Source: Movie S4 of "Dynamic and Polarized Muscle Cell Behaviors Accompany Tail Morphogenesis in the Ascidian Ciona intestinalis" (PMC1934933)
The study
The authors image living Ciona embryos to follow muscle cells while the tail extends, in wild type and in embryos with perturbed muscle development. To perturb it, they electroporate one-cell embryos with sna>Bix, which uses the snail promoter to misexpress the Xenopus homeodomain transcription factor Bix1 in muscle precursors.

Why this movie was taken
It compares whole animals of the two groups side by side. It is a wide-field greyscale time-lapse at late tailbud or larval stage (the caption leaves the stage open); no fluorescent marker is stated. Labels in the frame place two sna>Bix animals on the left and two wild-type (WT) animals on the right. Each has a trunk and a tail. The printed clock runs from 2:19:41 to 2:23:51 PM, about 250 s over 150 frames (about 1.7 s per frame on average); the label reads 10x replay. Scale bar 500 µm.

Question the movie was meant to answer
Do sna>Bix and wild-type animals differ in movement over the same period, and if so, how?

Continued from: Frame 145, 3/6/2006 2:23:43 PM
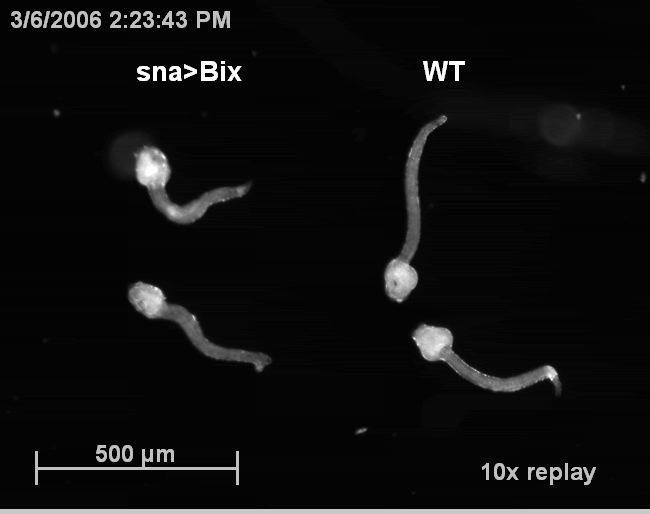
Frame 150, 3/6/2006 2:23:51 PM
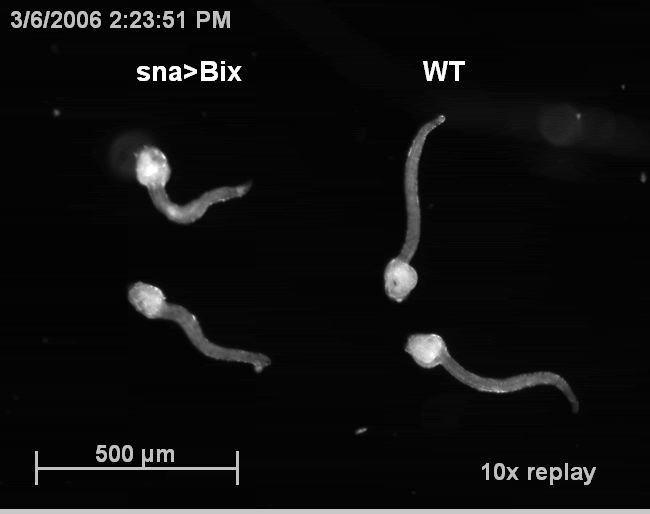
The lower wild-type animal relaxes its distal tail almost at once and then rests to the end. By 2:23:45 the hook has opened, restoring the tail base-to-tip distance from about 290 to 350 µm as trunk and tip move apart, so this was another brief contraction. The notochord probably straightened the tail elastically, with opposite-flank shortening still possible. Specks switch from the concave to the convex edge near mid-tail, so the body also rolled and the hook was partly exaggerated. The upper animal holds its shallow S.

Over about 250 s, both wild-type animals flexed repeatedly in short, isolated bouts without sustained swimming, whereas neither sna>Bix animal bent its tail; the lower one's trunk only crept by about 7 µm. Their unchanging kinks therefore look like built-in form rather than active bends. Wild-type flicks that fell between exposures still left shifts of about 10 µm or more, and the sna>Bix animals show no such jump, so flicks of similar strength were probably not missed, though feebler twitches could have been. Impaired muscle differentiation is the likeliest cause given where Bix1 was targeted, but absent neural drive or poor health would look the same, and each group has only two animals.

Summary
The ascidian tail works as a bending motor: flank muscle shortens against a stiff notochord, whose elasticity probably restores the resting curve. Both wild-type animals ran this motor in isolated bouts. The lower one acted at 2:20:08, 2:20:54, 2:21:39, 2:22:23, 2:23:05 and 2:23:43; the bend itself shows in the first and the last three, and the other two are inferred from displacement. The upper one bent both ways. It deepened its arch or hooked at 2:20:17, 2:21:44, 2:22:21, 2:22:53 and 2:23:25, and opened or reversed it at 2:20:20, 2:20:59, 2:21:30, 2:22:06, 2:22:48 and 2:23:28. Strong hooks reversed within about 4 s, and slower changes between bouts probably combined rolling with elastic settling. Neither animal swam steadily, but the upper one's trunk ended about 175 µm from its start, with its body axis turned by about 75°. Both sna>Bix animals kept the same kinked tails throughout, the lower one's trunk creeping by about 7 µm, mostly early, without bending. The perturbed animals therefore elongated a tail that was about a quarter shorter and showed no motility.

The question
Yes, they differ: both wild-type animals bend their tails and reposition themselves repeatedly, whereas neither sna>Bix animal visibly bends. The hooks at 2:20:17, 2:22:53 and 2:23:43 show active bending, and comparing 2:19:41 with 2:23:51 shows the wild-type reorientation beside unchanged sna>Bix tails. Stillness during wild-type bouts, rather than shared rests, carries the contrast. Even flicks missed between exposures left wild-type shifts of about 10 µm or more, and sna>Bix animals show no such jump. The movie answers the question clearly for these four animals over 250 s, but only partly for the groups, with two animals each. It does not show why sna>Bix animals are still: faulty muscle, missing neural drive or poor health would look alike. The study's companion movies favour muscle: labelled wild-type muscle cells lengthen along the tail over about an hour, whereas those of a sna>Bix embryo stay mostly polygonal, though they do not test contraction.

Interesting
1. Each flank may have its own slow timer. The lower wild-type animal acts at intervals of about 46, 45, 44, 42 and 38 s. The upper one looks irregular until its bends are sorted by direction: openings come 31 to 42 s apart, and deepenings 32 to 37 s apart after one gap of 87 s. In other work the left and right MN2 motor neurons of tailbud embryos each oscillate with a period near 40 s, drive one-sided flicks before swimming begins, and synchronise only later (PMC9880257). These animals may therefore be at that pre-swimming stage. The lower animal's rhythm is fairly well supported; two timers in the upper one is a guess, because roll can mimic a change of bend. Imaging calcium in both MN2 cells with the tail in fast view would test it, and doing so in sna>Bix animals would separate lost drive from faulty muscle.

2. The upper wild-type animal's flicks add up to a turn of about 75°, and bends to both sides turn it the same way. One dominant flank therefore need not explain the turn; bending and recovery that follow different paths, or contact with the dish, could. The turn is certain, the mechanism a guess. High-speed imaging of whole flicks, with roll tracked, would test it.

3. The sna>Bix tails keep fixed kinks, broad bases and irregular tips. A companion movie of another sna>Bix embryo shows a knobbed tail tip while the tail is still extending, so the tip defect can arise during morphogenesis. Uneven, perhaps mosaic, loss of normal muscle could let the notochord buckle; fixed kinks are well supported, the cause is not. Co-electroporating a reporter, staining muscle and notochord, and comparing kinks with transgene-positive cells and paralysed wild type would test it.

